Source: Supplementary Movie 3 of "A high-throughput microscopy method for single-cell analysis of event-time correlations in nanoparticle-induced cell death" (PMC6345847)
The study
The authors place single human cells on micropatterned adhesive squares (30 × 30 µm), expose them to amino-modified polystyrene nanoparticles, and read the timing of changes in fluorescent markers cell by cell.

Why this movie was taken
It shows fluorescence in cells alongside the intensity traces measured from them. The cells are A549 (human lung cancer epithelial line), selected from one field of view and given 58 nm nanoparticles at 100 µg/mL, the higher of two doses. Left, top to bottom: phase contrast; TMRM (green), which accumulates in mitochondria that keep their membrane potential; LysoTracker (red), which fluoresces in acidic compartments such as lysosomes and late endosomes. Each block is a 6 × 3 montage of cells. Right: normalised intensity against time for TMRM (top) and LysoTracker (bottom). The supplement's legend names CellROX instead of TMRM; the frame labels and main text say TMRM. Images every 10 min at ×10; printed clock 00:10 to 30:00 h, with nanoparticles added before imaging. Scale bar 30 µm.

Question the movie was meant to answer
How do the two dye signals and the cells' appearance change over time, and how much do individual cells differ?

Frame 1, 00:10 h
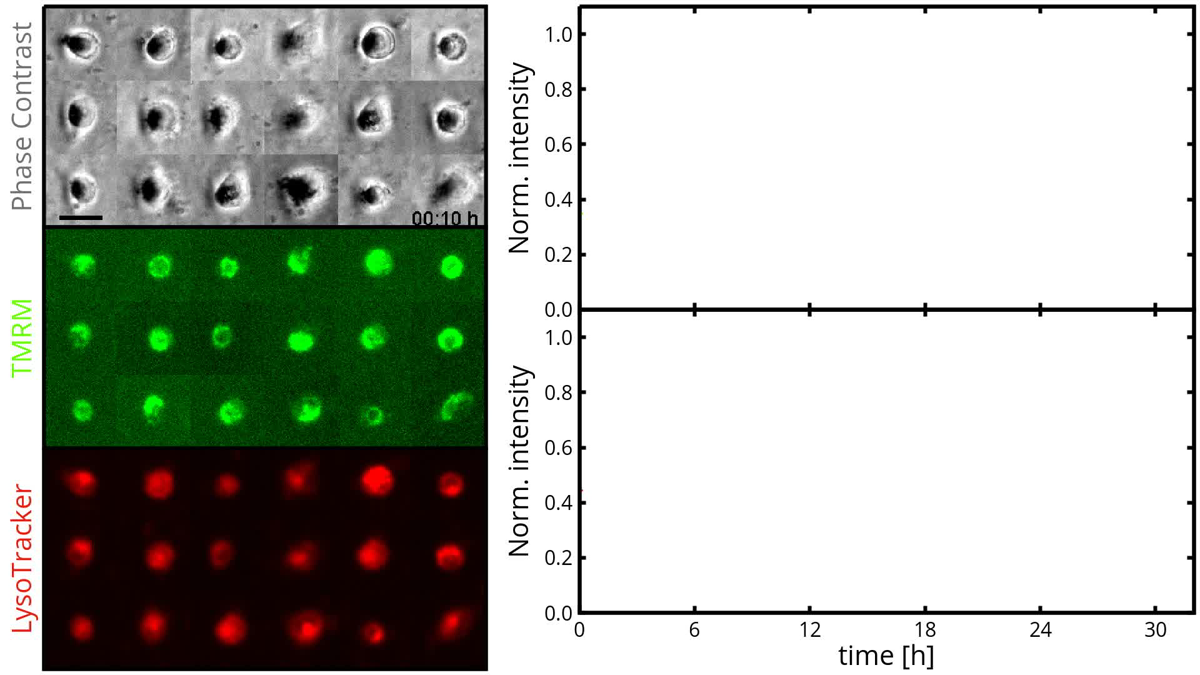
Each A549 cell sits alone on its own adhesive square, so whatever happens to it cannot be blamed on contact with a neighbour. Two organelle systems are being followed. Mitochondria pump protons out across their inner membrane, and the resulting voltage draws in cationic TMRM; lysosomes pump protons inward, and the weak base LysoTracker is trapped in their acid lumen. In other cell types, amino-modified polystyrene particles are endocytosed, reach lysosomes within about 3 h, swell and permeabilise them, and released cathepsins can then damage mitochondria (PMC5936715). The experiment asks when each system fails, and in what order, in each cell.

At 00:10 h both systems still work: all panels show TMRM and LysoTracker. The middle row's fifth panel and the bottom row's third appear to be the same cell shown twice, so 18 panels hold 17 cells. TMRM forms rings or crescents in many cells, consistent with polarised mitochondria packed around an unstained nucleus, while LysoTracker is often concentrated to one side, probably clustered acidic vesicles that blur together at ×10. Most cells are compact and narrower than their 30 µm squares, but several have ragged or flattened edges, so spreading is incomplete and uneven. Brightness already differs between cells, plausibly reflecting size, organelle content or dye loading. Because particles are already present, this is an early-exposure state rather than an untreated baseline, and the traces have yet to begin.

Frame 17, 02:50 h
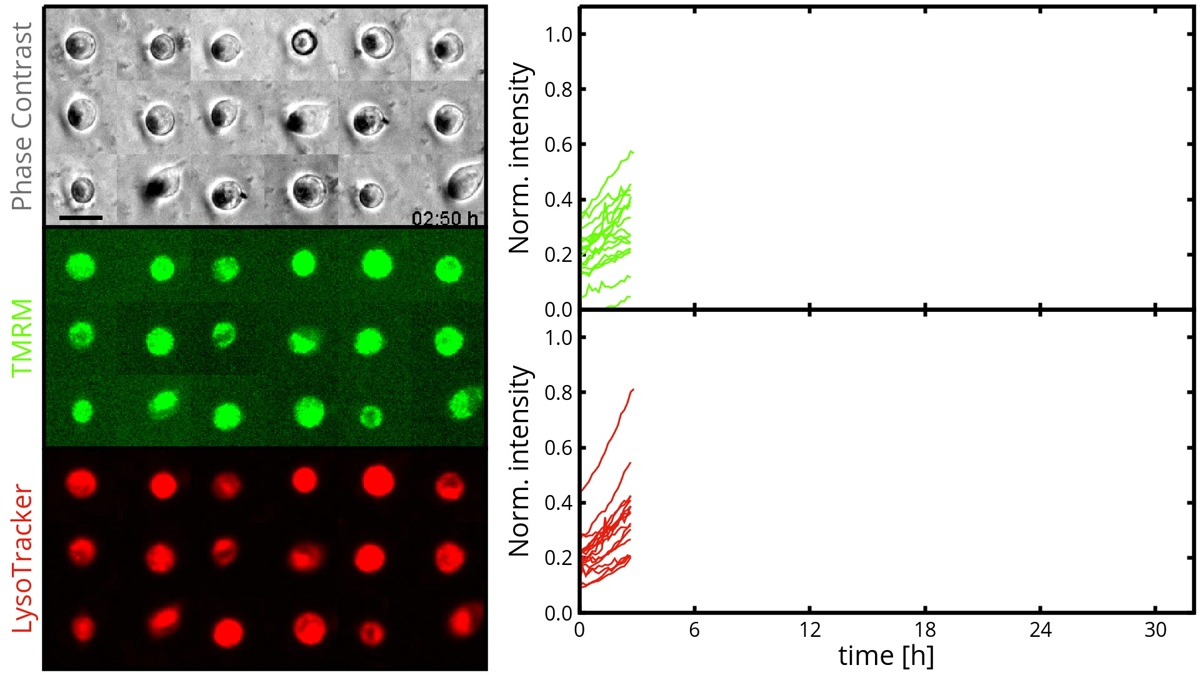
Both organelle systems keep holding their gradients through nearly three hours of exposure, and the cells accumulate dye rather than losing it. Nearly every TMRM and LysoTracker trace climbs, with no collapse. Continued dye loading would raise both together. Particle uptake is a real alternative for LysoTracker, because these particles enlarge the acidic compartment and raise its signal in other work, including in A549 (PMC5936715, PMC4169620); without untreated cells the two cannot be separated. In LysoTracker, the brightest cell rises from about 0.44 to 0.8 and the dimmest from about 0.1 to 0.2, so both roughly double. Much of the spread therefore probably reflects starting size or organelle content.

The cell surface is far more active than the organelles. Several cells throw out a ragged fringe of bleb-like protrusions around 00:40 to 01:40 and then become smooth and round, while a few stretch into teardrops with a thin spread edge, so adhesion and cortical tension are being reset differently from cell to cell. The top row's fourth cell runs through this sequence fastest: it fills much of its square at 00:40, has a ragged fringe by 01:10 and is a compact sphere by 02:00. It retains both dyes, which argues against death; mitosis or loss of attachment could explain it. Several TMRM rings fill in, probably because rounded cells are thicker and the display saturates.

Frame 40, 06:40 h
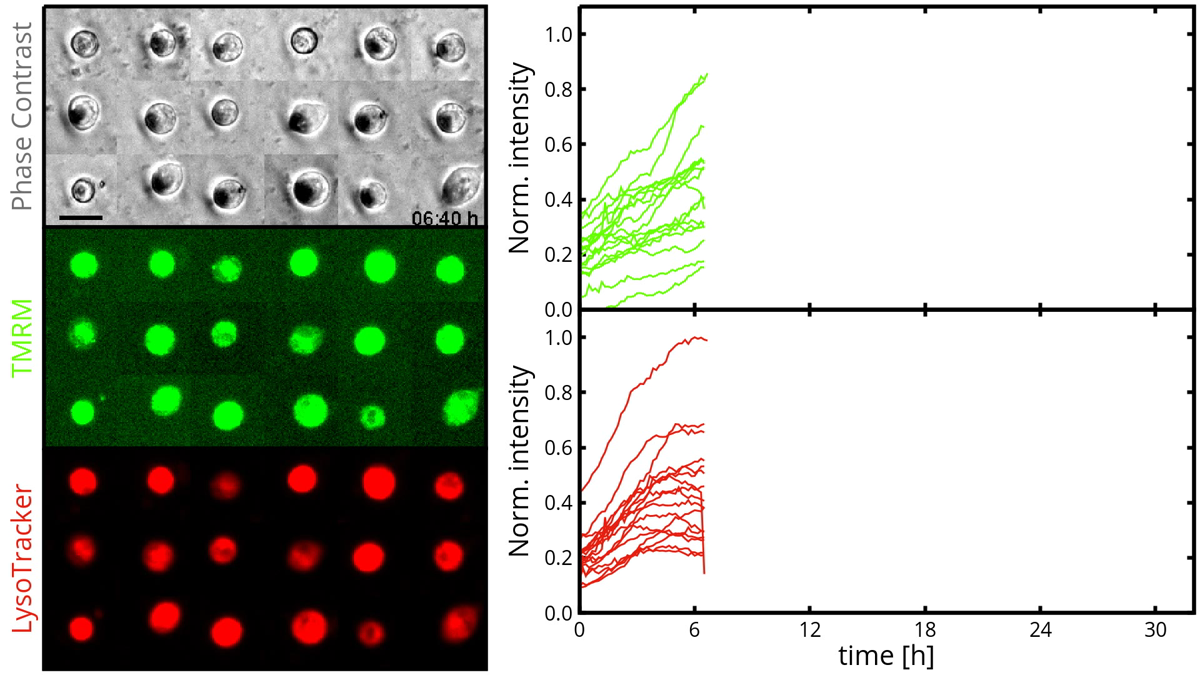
The lysosomal signal stops growing while the mitochondria keep gaining TMRM, so the two organelle systems part ways. Most LysoTracker traces flatten between about 4 and 6 h, the brightest near 1.0, and several edge down; one falls abruptly to about 0.14 at the end. Most TMRM traces still climb, the top two reaching about 0.85, though one mid-range trace dips. Shared dye loading therefore no longer explains both signals. The plateau could be LysoTracker reaching equilibrium, or nanoparticle load beginning to weaken acid retention in lysosomes. The abrupt fall would fit sudden lysosomal leakage, but a single last point could be a measurement error, and no cell in the montage clearly goes dark. Mitochondria are not failing broadly.

The elongated cell in the bottom row retracts into a ball, so it has probably lost spreading or gained cortical tension. The early sphere has stayed round for over four hours without dividing, which makes normal mitosis unlikely.

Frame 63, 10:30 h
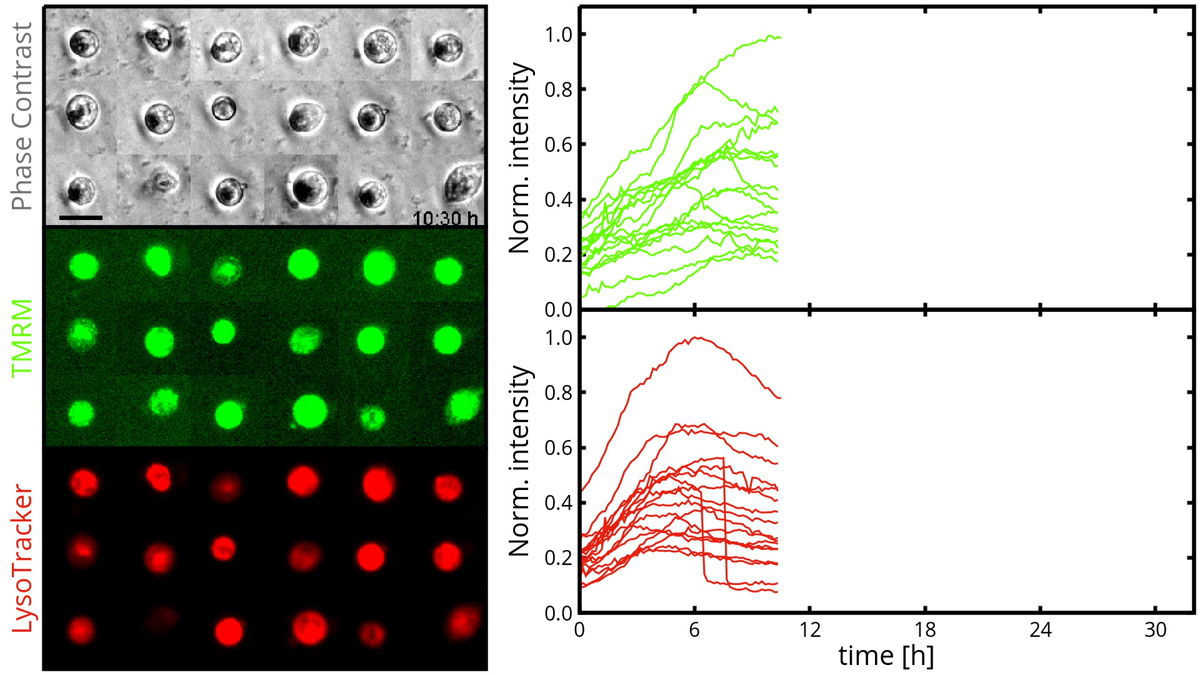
The first cell in the montage dies, while LysoTracker begins a slow decline in most of the others and mitochondria mostly hold their voltage. The slow loss, with the brightest trace falling from 1.0 to about 0.78, would fit gradual loss of lysosomal acid under nanoparticle load, as well as bleaching or dye depletion. Bleaching cannot explain the abrupt falls. The trace that dropped at 6.5 h stays near 0.1, so measurement error now looks wrong; no panel goes dark at that time, so it probably belongs to a cell that is not shown. A second trace collapses near 7.6 h.

That second collapse matches the second cell in the bottom row. Between 07:40 and 07:50 it goes nearly dark in LysoTracker and loses its round, high-contrast outline within the same 10 min, although it had kept nearly all its LysoTracker until then. This fits rupture of the whole cell, which would abolish lysosomal acidity by itself; lysosomal rupture a few minutes earlier cannot be excluded. Granular TMRM persists in the wreck and fades over the next hours rather than vanishing at once. One TMRM trace turns down from near 0.6 at about that time, probably this cell. Elsewhere TMRM levels off or slips, except in a few cells still gaining.

Two compact spheres enlarge again without losing either dye, so rounding alone does not mark death.

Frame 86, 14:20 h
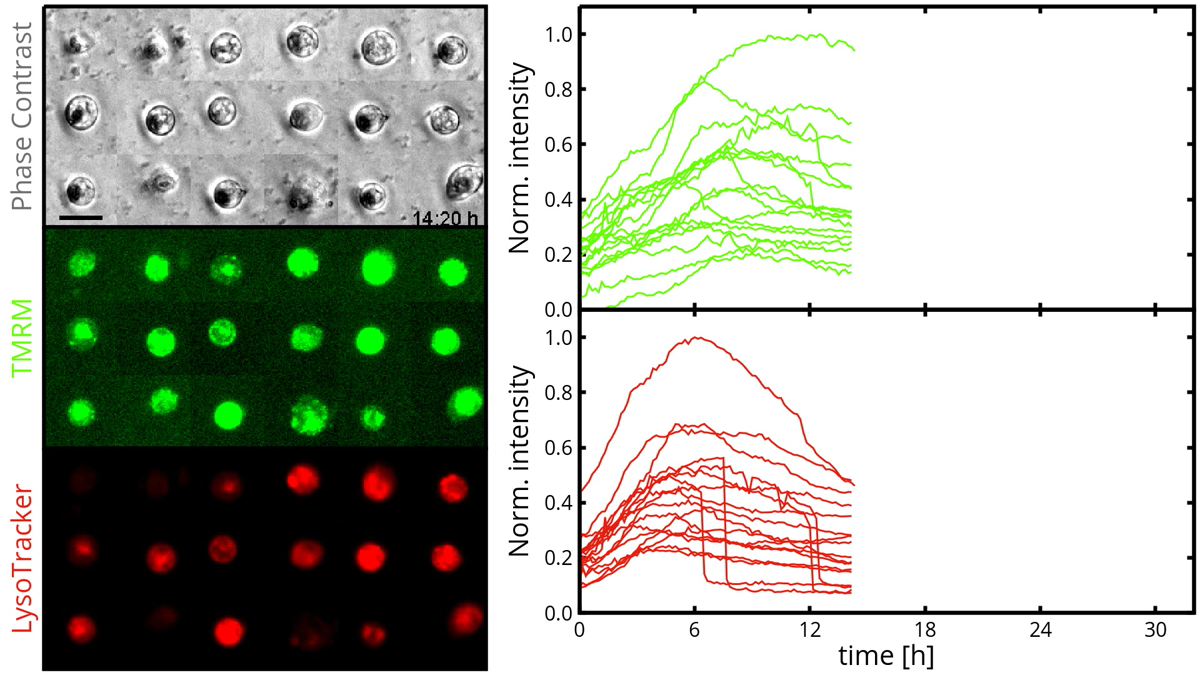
Three more cells fail abruptly, and in each the whole cell breaks down with its lysosomes. The first two cells in the top row go nearly dark in LysoTracker, at about 12:20 and 12:40, matching the two steep falls to about 0.1. The fourth cell in the bottom row, one of the brightest, follows at about 14:10; no trace falls then, so this cell is probably not among the plotted ones. All three lose their sharp, bright phase outline within a frame or so of losing LysoTracker, which suggests plasma-membrane rupture. Two TMRM traces step down at about the same time as the first two collapses, but only partly, leaving granular signal.

Lysosomal rupture may trigger this, but cell lysis could itself abolish the acid gradient; 10 min sampling does not settle the order. The cell that collapsed near 7.6 h still holds granular TMRM more than six hours later. Such signal is weak evidence of polarised mitochondria: it may be bound dye, or CellROX if the legend is right.

In survivors, LysoTracker keeps declining, the brightest to about 0.47. The small sphere in the middle row swells into a clear ball and its TMRM thins to a patchy ring, perhaps from water entry.

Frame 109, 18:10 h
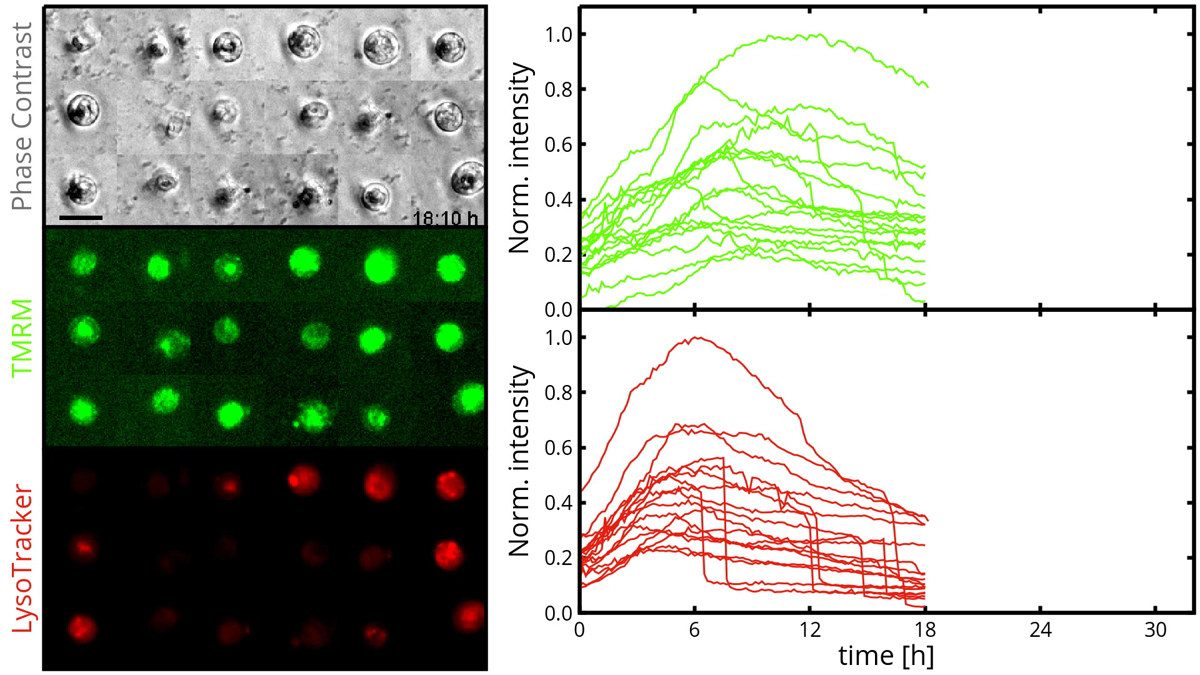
Cell death spreads: four more cells lose lysosomal acid, one of them shown in two panels, leaving 9 of the 17 intact. The second cell of the middle row fails by 15:00, the fourth by 16:10, the fifth (repeated as the bottom row's third panel) by 16:40 and the third by 17:10. They include bright and moderate LysoTracker cells, so acidic content alone does not set the time of failure.

The middle row's third cell, the swollen clear ball, separates two steps. Its LysoTracker slips by about a third from 15:30 to 17:00 while the outline stays sharp and TMRM falls only slightly. Then, within 10 min, LysoTracker drops to near background, TMRM falls by about a quarter and the outline blurs. It had widened by nearly a fifth, from about 17.5 to 21 µm, which fits swelling followed by membrane failure. In other work, cationic carriers make A549 cells swell and rupture by impairing the sodium pump (PMC4650577), so lysosomes need not be the only route. All four lose their refractile outline, again suggesting lysis.

TMRM responds unevenly: the second cell drops to a patchy ring and then a clump, the fourth dims to a shell, yet the fifth stays bright. Residual dye probably outlasts membrane voltage.

Among surviving cells, TMRM now mostly declines too, hours after LysoTracker peaked, which fits late mitochondrial weakening or dye loss.

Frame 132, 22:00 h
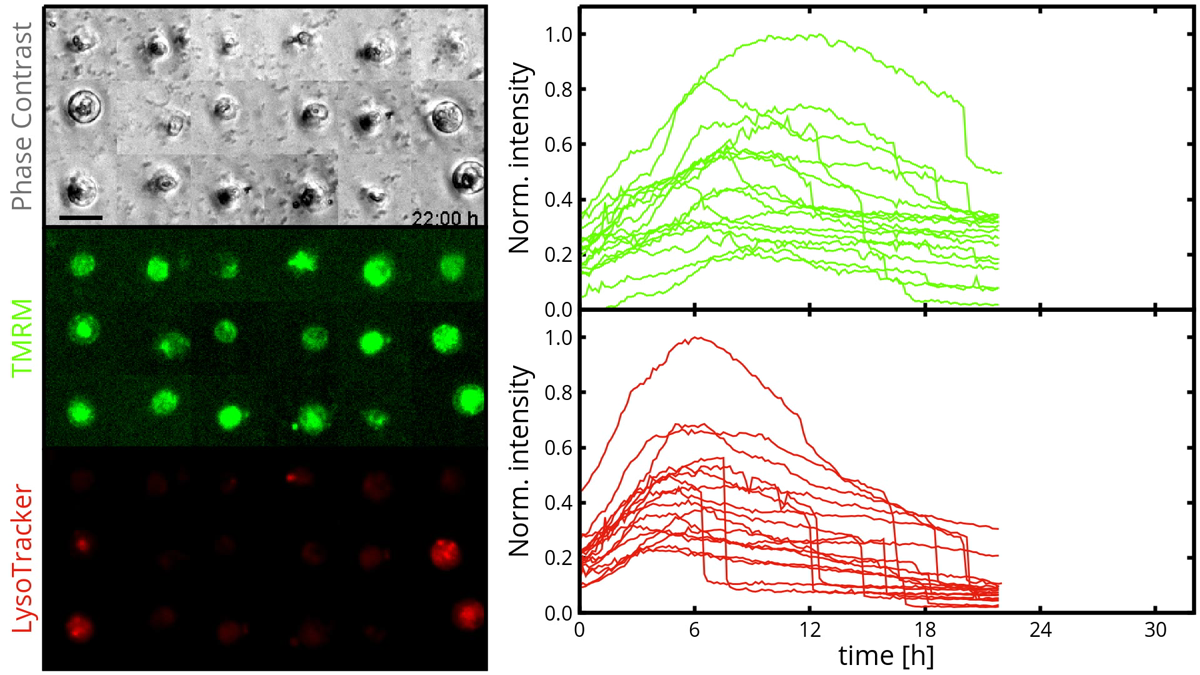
Five more A549 cells break down, leaving four of the 17 with an intact outline and visible LysoTracker: the first and last cells of the middle row and of the bottom row. The bottom row's fifth cell collapses by about 18:20, the top row's fourth by 18:50, its fifth and sixth at 20:20 to 20:30, and its third by 20:50. Each loses its refractile outline, which fits lysis, and LysoTracker falls to a faint haze, apart from one bright spot in the fourth cell.

TMRM falls at nearly the same time: the brightest TMRM trace, probably the top row's fifth cell, drops from about 0.73 to 0.5 near 20 h. Before that step this cell had already lost about 70% of its peak LysoTracker but only about a quarter of its peak TMRM, so lysosomal signal went first during the slow phase. Plasma-membrane rupture could then release part of both dyes at once. TMRM flattens instead of reaching zero, supporting bound, residual dye.

The middle row's first cell shows lysosomal loss without lysis: from 21:00 its LysoTracker shrinks toward a small spot, down about 30% by 22:00, while its outline stays sharp and TMRM holds. The middle row's last cell has widened from about 19.5 to 22 µm since 11:40, perhaps from water entry, and the bottom row's last has rounded into a clear ball.

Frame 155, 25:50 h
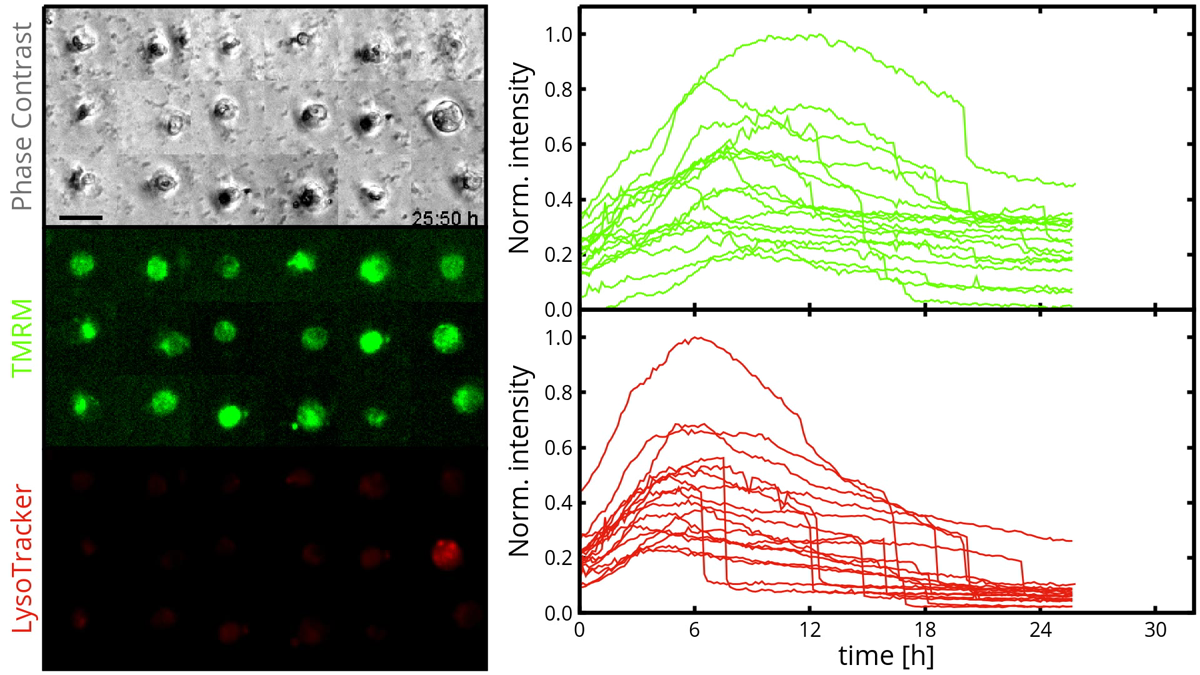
Three of the last four intact A549 cells die, leaving only the middle row's last cell with a sharp outline and clear LysoTracker. The bottom row's first cell breaks down by 23:20 h, matching the LysoTracker step from about 0.19 to 0.1. The middle row's first cell follows between 24:20 and 24:30, and the bottom row's last between 24:50 and 25:00.

The middle row's first cell gives the clearest order of events. By about 23:00 its LysoTracker has shrunk to a spot, less than half its level two hours before, while its outline stays sharp and its TMRM rises slightly. Only at 24:30 does it lyse, and TMRM then falls at once; one TMRM trace repeats this, rising and then stepping from about 0.36 to 0.26. Lysosomal acid retention therefore probably failed more than an hour before mitochondria and plasma membrane in this cell. Its diameter stayed near 23 µm, so it did not visibly swell first, whereas the bottom row's last had rounded into a clear ball.

TMRM shrinks to an off-centre clump in the two first-column cells and dims in the bottom row's last. That last cell loses bright LysoTracker at 25:00 with no matching trace, so it was probably not plotted or only partly measured.

The survivor loses LysoTracker only slowly, to about 0.26. The top row's fourth cell loses its lingering bright spot by 24:30, perhaps a last acidic vesicle.

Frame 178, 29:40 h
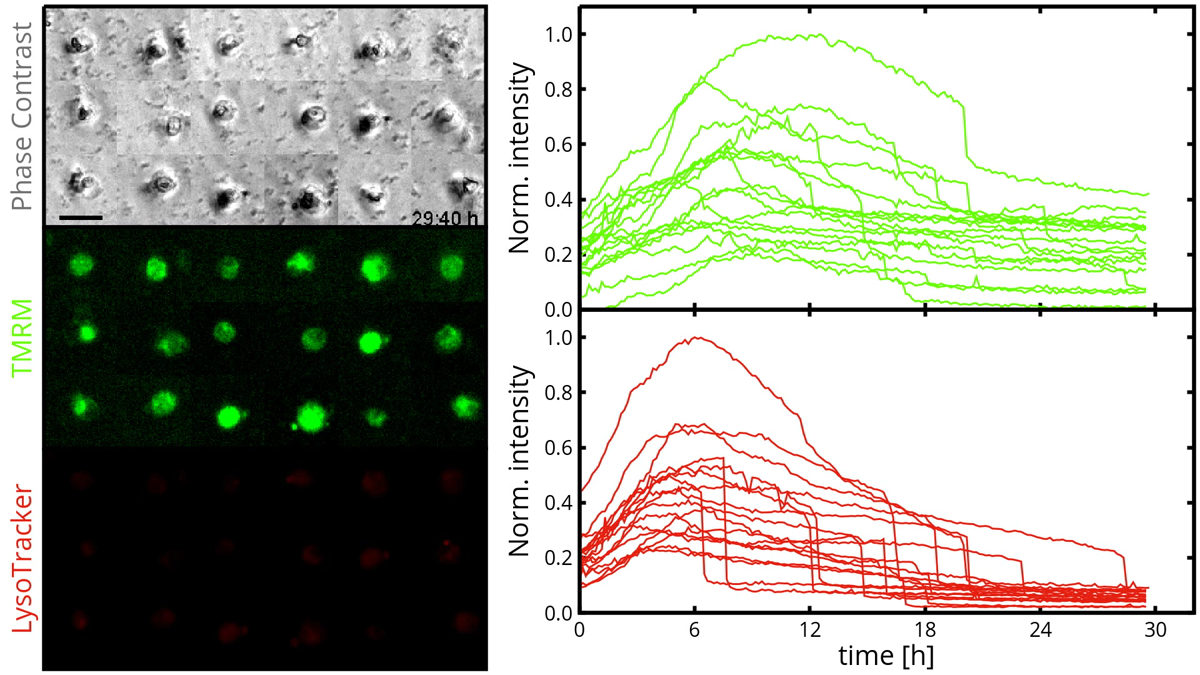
The last intact A549 cell dies, so all 17 cells have now lost their sharp outline and most of their LysoTracker signal. The middle row's last cell stays a clear ball through 28:30 h, its contents looking like a darker mass inside a pale envelope by 27:10, which fits water entry separating a swollen membrane from the cell body. By 28:40 it has collapsed. Its LysoTracker declines to about 0.22, then drops to 0.1 near 28.5 h, and one TMRM trace steps from about 0.14 to 0.08 at the same time. This again suggests swelling followed by membrane rupture. The final step has no resolvable order between organelles, although LysoTracker had been falling for many hours beforehand. A LysoTracker speck remains, perhaps one sealed acidic vesicle.

TMRM brightens by about a quarter in the bottom row's fourth cell, which collapsed about 14 h earlier, while the other cells together dim. Late TMRM therefore does not reliably report polarised mitochondria; dye redistribution or binding is likelier.

Visible collapses span roughly 7.6 to 28.5 h under one dose, so individual cells differ mainly in when they fail.

